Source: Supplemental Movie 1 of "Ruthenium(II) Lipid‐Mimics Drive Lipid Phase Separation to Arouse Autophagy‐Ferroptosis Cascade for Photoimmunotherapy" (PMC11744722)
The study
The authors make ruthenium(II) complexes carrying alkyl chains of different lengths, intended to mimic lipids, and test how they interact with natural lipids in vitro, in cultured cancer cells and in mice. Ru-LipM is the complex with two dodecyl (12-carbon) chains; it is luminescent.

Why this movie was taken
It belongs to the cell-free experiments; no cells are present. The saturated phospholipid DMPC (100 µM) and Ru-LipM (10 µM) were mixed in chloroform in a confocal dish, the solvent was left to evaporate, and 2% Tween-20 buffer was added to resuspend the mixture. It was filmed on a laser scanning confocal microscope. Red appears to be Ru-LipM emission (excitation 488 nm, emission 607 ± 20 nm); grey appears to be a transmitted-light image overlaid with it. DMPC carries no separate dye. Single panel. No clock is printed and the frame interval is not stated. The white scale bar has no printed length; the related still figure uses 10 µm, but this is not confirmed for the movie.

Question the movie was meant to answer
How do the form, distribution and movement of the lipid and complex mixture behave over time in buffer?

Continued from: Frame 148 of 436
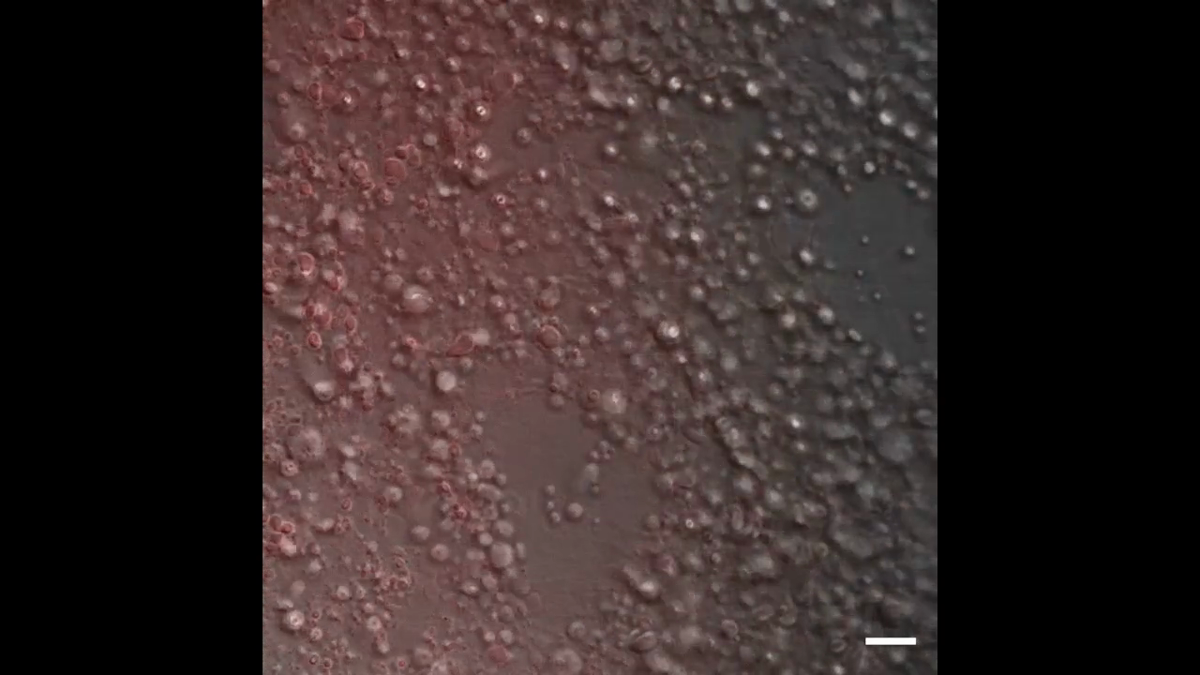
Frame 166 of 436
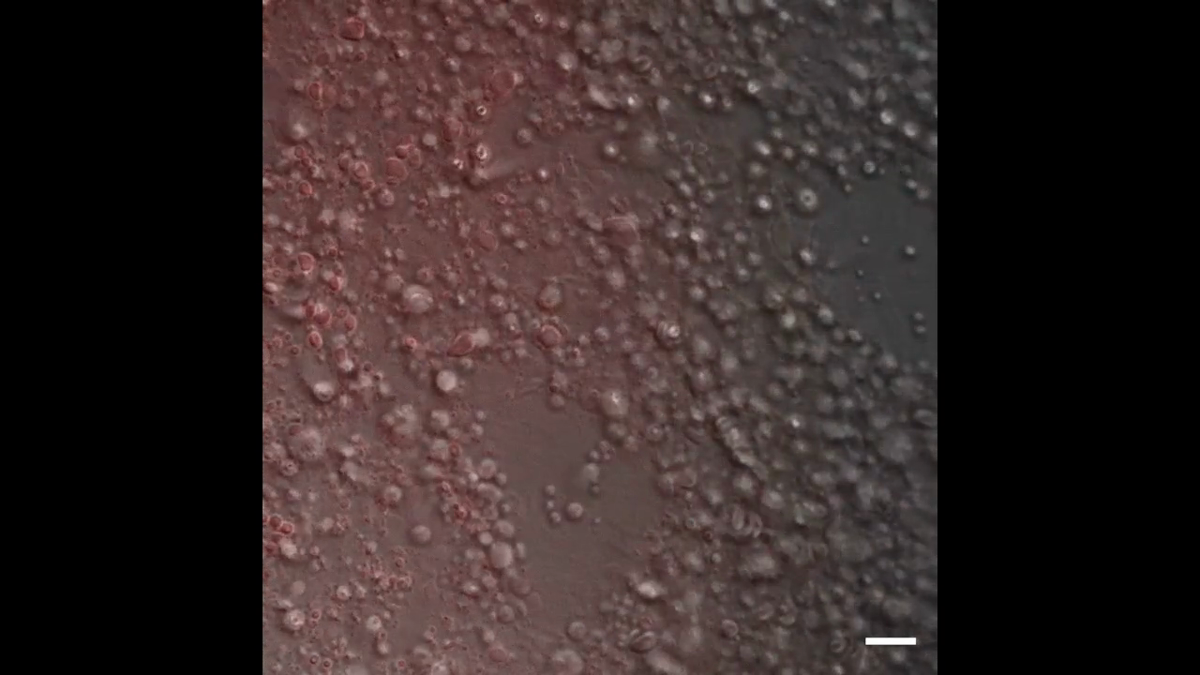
The film is still swelling and opening its folds into larger, thin-walled bodies, in one step midway and another at the end, with holds between. In the intermediate film, the last step replaces a small, bright body and nearby thread-like folds with a wider, faintly Ru-LipM-emitting rounded body. Folded bilayer has probably taken in water and ballooned there, perhaps joined by the small body, though that body could have detached while a vesicle drifted into focus. Nearby, a compact bright body becomes visibly layered, and paired, bean-like folds sharpen in the Ru-LipM-poor film, again suggesting stacked bilayers.

The tethered teardrop keeps its shape but now emits more evenly across its face, as do a few rounded neighbours. Focus on a membrane cap could cause this as well as Ru-LipM-bearing lipid inside, so a hollow interior is less certain than I suggested. Bodies in the bare patches hardly change, so loss there has slowed, and the overall Ru-LipM gradient holds.

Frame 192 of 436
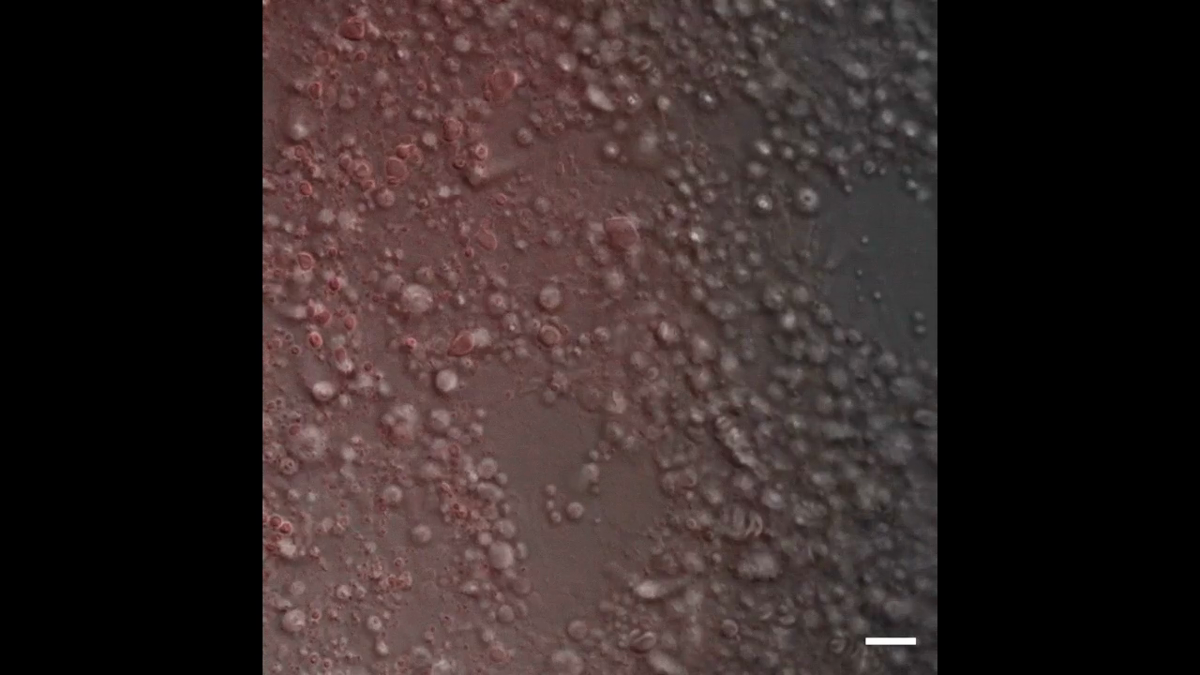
The film is still swelling and folding, now in two steps separated by a hold. In the intermediate film, the ballooned body sharpens into a broad, flat-topped form with stronger Ru-LipM emission. It stays in place through both steps, so it is probably an anchored bilayer body taking in water and not a vesicle drifting through focus, though refocusing could still add to its apparent growth. A larger body in the Ru-LipM-rich zone also widens and emits more distinctly, consistent with the complex staying in its membrane.

Not all structures swell. The compact layered body loses its visible layers in the last step and becomes a plain oval, so its stacked bilayers may have merged or simply turned. In the Ru-LipM-poor film, the bean-like folds become a clearer set of nested crescents, and a compact body lengthens into a spindle. Some small bright bodies in the Ru-LipM-rich zone and one in the outer bare patch disappear, so slow detachment or solubilisation continues. The overall Ru-LipM gradient persists.

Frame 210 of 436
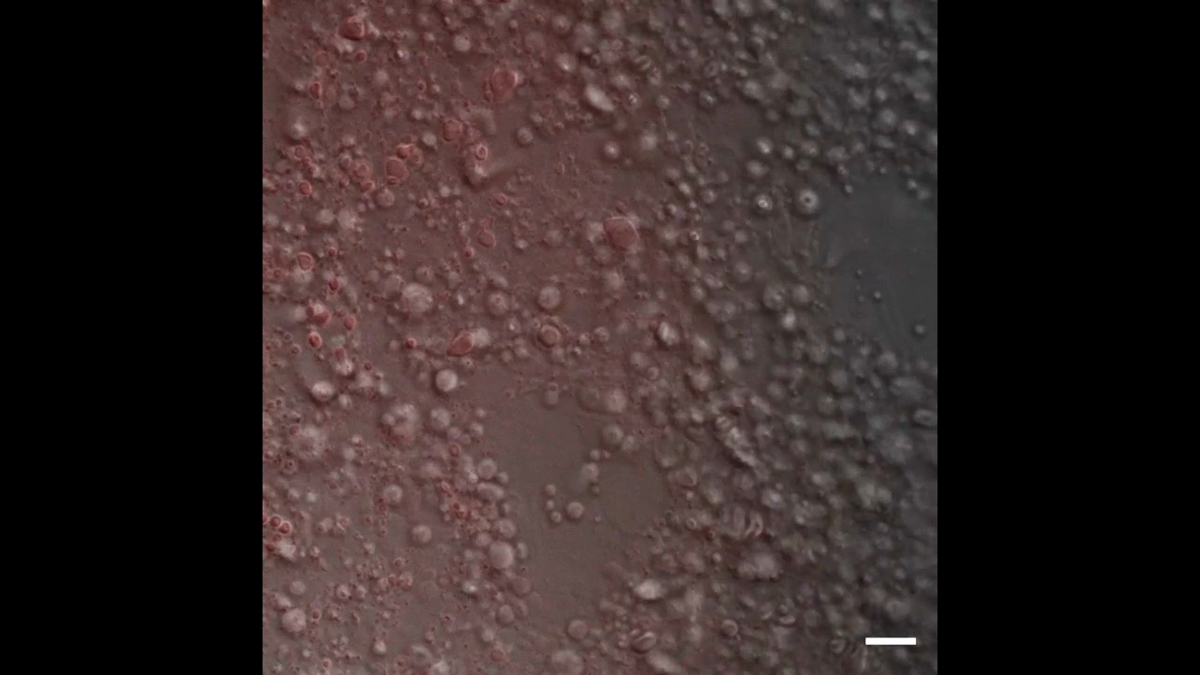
The film is rounding up more than swelling, in two small steps separated by a hold. At the upper edge of the central bare patch, a ragged cluster gives way to a small ring and a smooth, elongated body, and a wide, faint body beside them becomes clearer. This suits fluid bilayer relaxing under tension and edge energy, with lipid pooled by fusion or by feeding along the film. I see no joining event, so loss of some bodies and refocusing of others remain possible. The spindle below that patch keeps its bright core while its hazy tail fades, perhaps retracting or leaving focus.

The flat-topped, Ru-LipM-emitting body softens its edge but hardly widens, so its water uptake has probably slowed or its membrane is now taut. In the outer bare patch one body disappears, and at the patch margin the larger, layered member of a touching pair loses its outline while its smaller neighbour stays the same size. Collapse, detachment or dissolution therefore fits this loss better than fusion. Fine threads beside this patch look clearer, probably lipid tubes coming into focus. The Ru-LipM gradient persists, so the remodelling mixes the complex only locally.

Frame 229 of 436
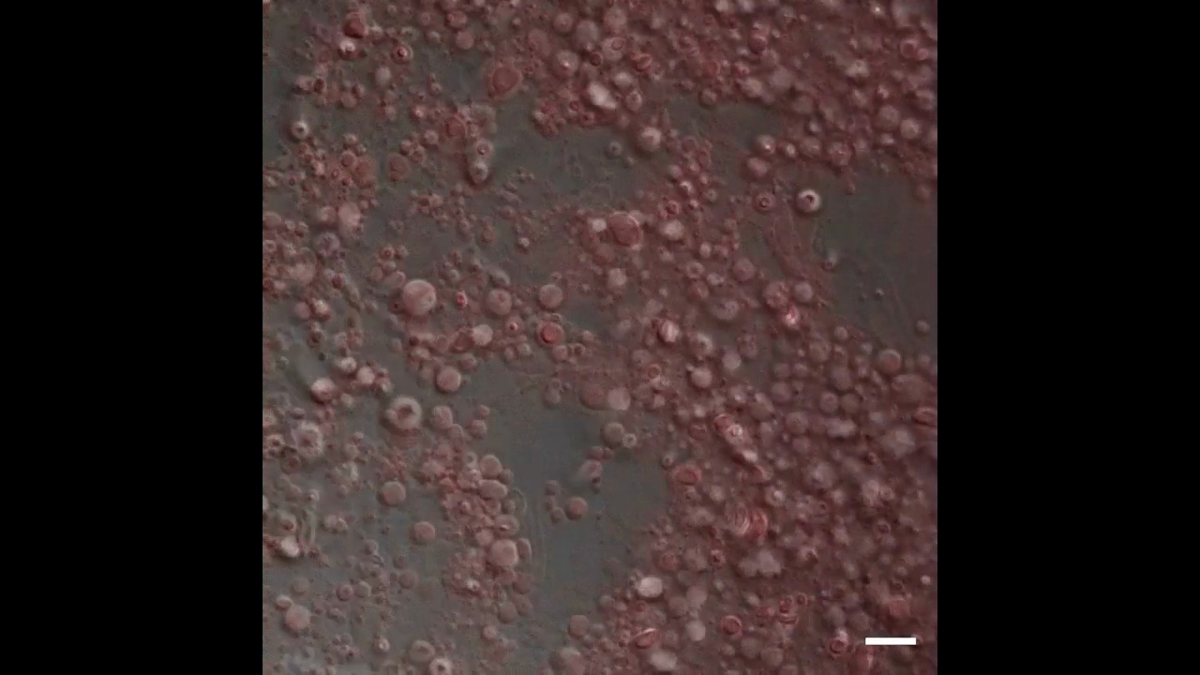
The lipid bodies in the thick film now prove to carry Ru-LipM, so calling that film Ru-LipM-poor was probably wrong. Over two consecutive steps its nested crescents and many vesicle-like bodies begin emitting where they lie, and at each step the whole field shifts slightly in the same direction. Complex crossing the film should advance as a front. A field-wide jump, with a shared shift and opposite changes elsewhere, better fits refocusing through a tilted or uneven sample, so the lasting gradient was probably largely optical, though a display change is also possible.

Diffuse emission falls to almost nothing in the central bare patch over the same two steps, and between bodies of the formerly rich zone mainly in the second, while rims and folds still emit. Ru-LipM therefore appears mainly lipid-bound, with little in the surrounding buffer or Tween-20 micelles at this plane; the lost haze may have come from thin film on the glass.

Many bodies also look rounder, and one end of a ridged spindle becomes an emitting, rounded body, perhaps a fold swelling. Fine threads beside the central patch are probably lipid tubes entering focus.

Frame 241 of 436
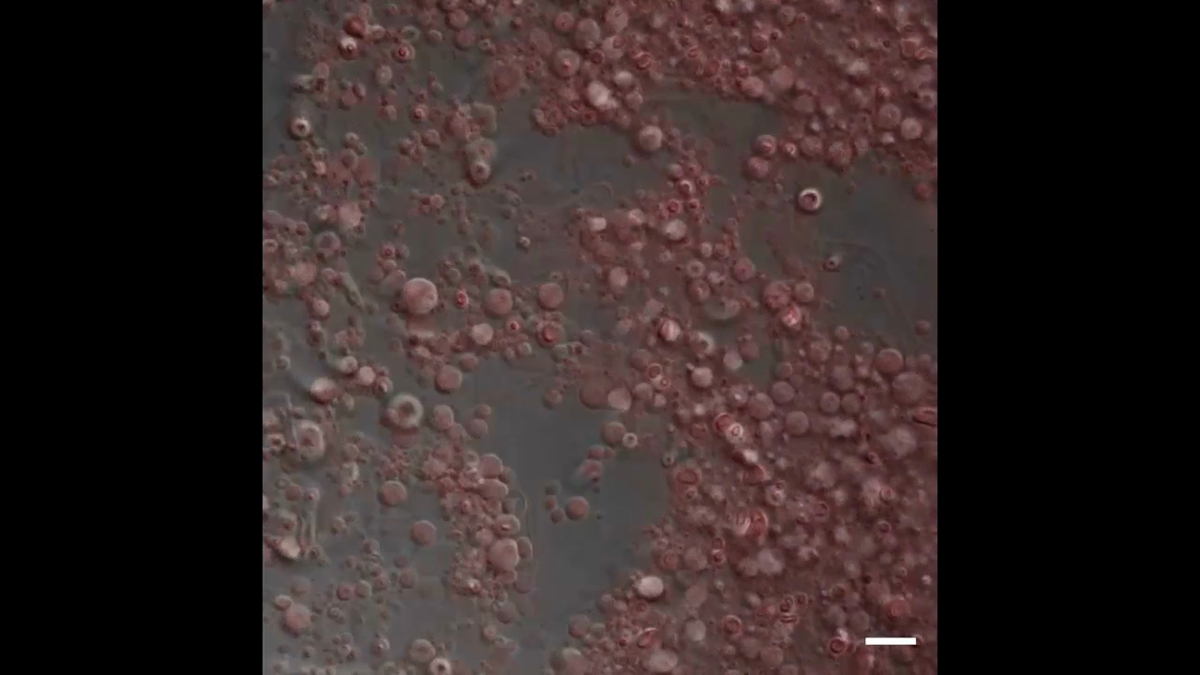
The mixture now shows fewer tiny bodies and wider large ones, mainly in one step late in the interval. Many tiny bodies leave the formerly Ru-LipM-rich zone, exposing smoother ground, while most large neighbours stay put and look about a tenth to a fifth wider. Coarsening would give this pattern, with lipid passing from small bodies to large ones by fusion, along the film or in Tween-20 micelles. However, the whole field shifts again in that step, as in the two before it, so refocusing towards the middle of the large bodies may account for part or all of both changes. A wide, rimmed, emitting body in the intermediate film also vanishes, with only small bodies left at its site. It may have burst, collapsed, floated off or left focus.

Folded lipid also resolves further. The ridged spindle in the thick film now looks like a row of separate rounded, emitting bodies, perhaps a multilayered fold pinching apart. Looped threads, probably lipid tubes, become clearer in the bare patches, and an isolated body there shows a sharper inner ring. Ru-LipM emission remains on rims and bodies, still consistent with lipid-bound complex.

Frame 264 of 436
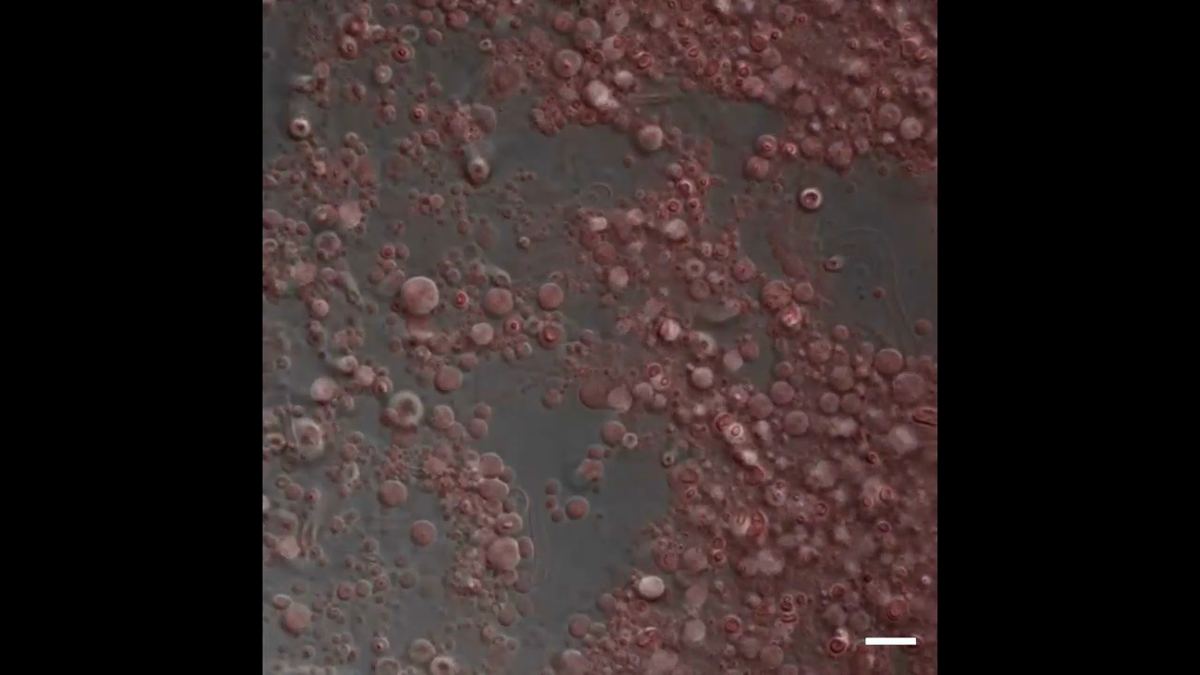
The mixture is settling, with most larger bodies holding their size and place while thin lipid threads become the most changed structures. Threads lengthen or sharpen along the margin of the central bare patch, across the outer one and in the gap beneath the dense upper film. These are probably bilayer tubes drawn out between anchored lipid. Tubes lying near the glass and coming into focus would look the same, and several hazy bodies sharpen over the same interval, so growth is unproven.

Not all the elongated lipid persists. In the thick film, a row of parallel, finger-like folds thins and shortens, perhaps retracting or leaving focus. Above the central patch, one of two stacked bodies disappears early, leaving haze over its unchanged partner, which favours detachment or lifting over fusion. Loss of small bodies has otherwise slowed, so the remaining ones are probably better attached. Ru-LipM still marks bodies and rims, with no clear gain in the bare patches, consistent with lipid-bound complex.

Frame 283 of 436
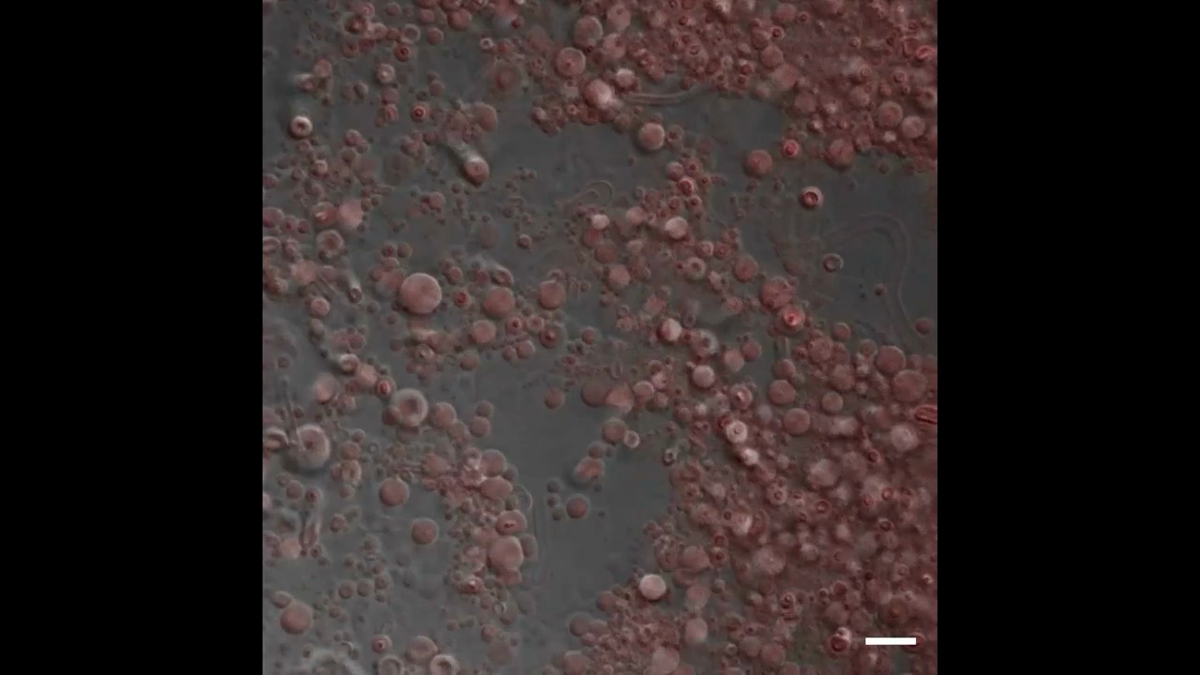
The mixture now shows one lipid body apparently emptying into, or fusing with, its neighbour. At the margin of the outer bare patch, a body touching a slightly larger one first loses its Ru-LipM emission, leaving a crisp grey disc. When the disc vanishes in the next step, the partner widens by about a seventh, while most other large bodies widen by only a few per cent. The gain could hold much of the lost body's lipid if both are spheres, so fusion or lipid transfer fits. The whole field shifts slightly in these two steps, so refocusing may exaggerate it. Why emission goes first is unclear. The disc may lie above the confocal plane, but a vesicle rising freely should blur, and this one stays sharp. Loss of Ru-LipM followed by Tween-20 dissolution is also possible.

In the final step, a tilted, elongated body in that patch becomes a round ring, probably by turning or relaxing, and a plump body among the left-hand film widens into a smoother, rimmed one. Threads there and beneath the dense upper film look longer and more looped, consistent with flexible bilayer tubes, though refocusing may still contribute. Weak haze between central bodies declines while the bodies keep emitting, again favouring lipid-bound Ru-LipM.

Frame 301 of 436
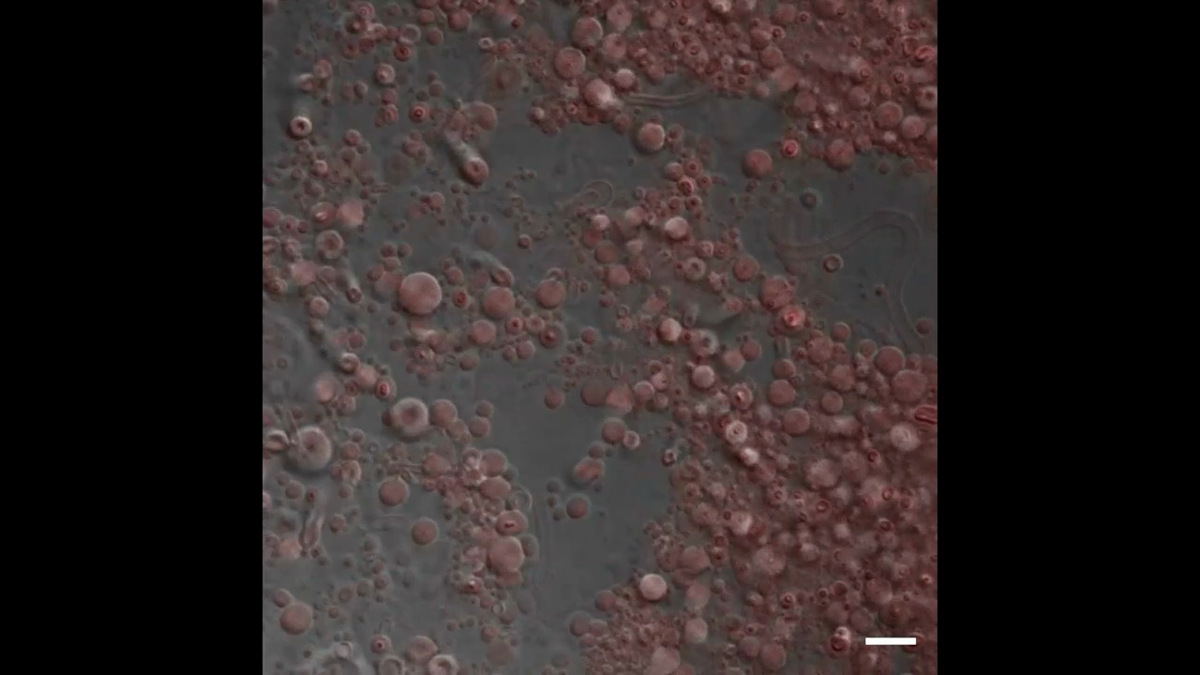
The mixture changes little, apart from one more body losing its Ru-LipM before its outline. In the outer bare patch, an isolated, ringed body emits Ru-LipM until the last step, then becomes a faint grey disc of similar size at the same spot. Nearby bodies stay sharp and emitting and the field does not shift, so a focus change is unlikely. This repeats the order of loss seen earlier, but here no touching partner could receive the lipid. A vesicle rising out of the confocal plane, or one giving up complex and lipid to Tween-20, would both fit; the disc's sharp outline gives no clear choice between them.

Lipid threads change most otherwise. In that patch they now form a broad, curved band with parallel edges, and the loop above the central patch looks more complete. These may be the two walls of wide bilayer tubes or neighbouring thin tubes bending together; threads settling into focus would look similar. They emit little Ru-LipM, probably because they hold little membrane or lie outside the plane. Most large bodies widen by no more than a few per cent, so growth is slow here but need not have finished.

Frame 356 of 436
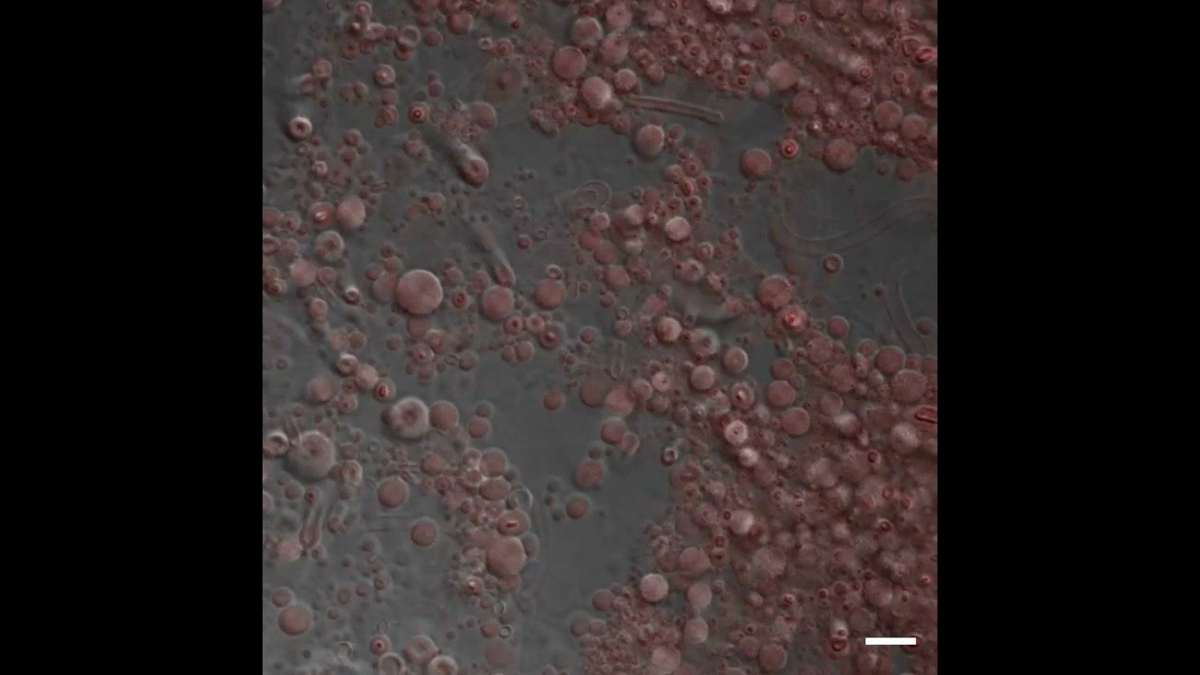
The lipid changes most visibly in its tubes, which bend and swing, while the anchored bodies slowly widen. Beneath the dense upper film, a curved pair of lines becomes a straight, parallel-walled rod with a rounded free end and faint Ru-LipM emission. In the outer bare patch, the broad band changes from an arch to a shallow wave, keeping its two edges together. This favours single wide tubes over the neighbouring thin ones I also suggested, and real bending over refocusing alone. Thermal motion or slight flow probably moves them, with one end tethered.

Many large bodies become roughly 5 to 10 per cent wider at the same sites, with no field-wide shift to suggest refocusing. They are probably taking up water, or lipid from smaller bodies. In the intermediate film, an angular body and its touching partner become one round body in a single step. Fusion and relaxation would explain the rounding, but the partner may simply have detached. The grey disc in the outer bare patch disappears early, so that body lost its outline after its emission, by rising away or dissolving in Tween-20. Ru-LipM stays on lipid bodies, with no clear release into buffer.

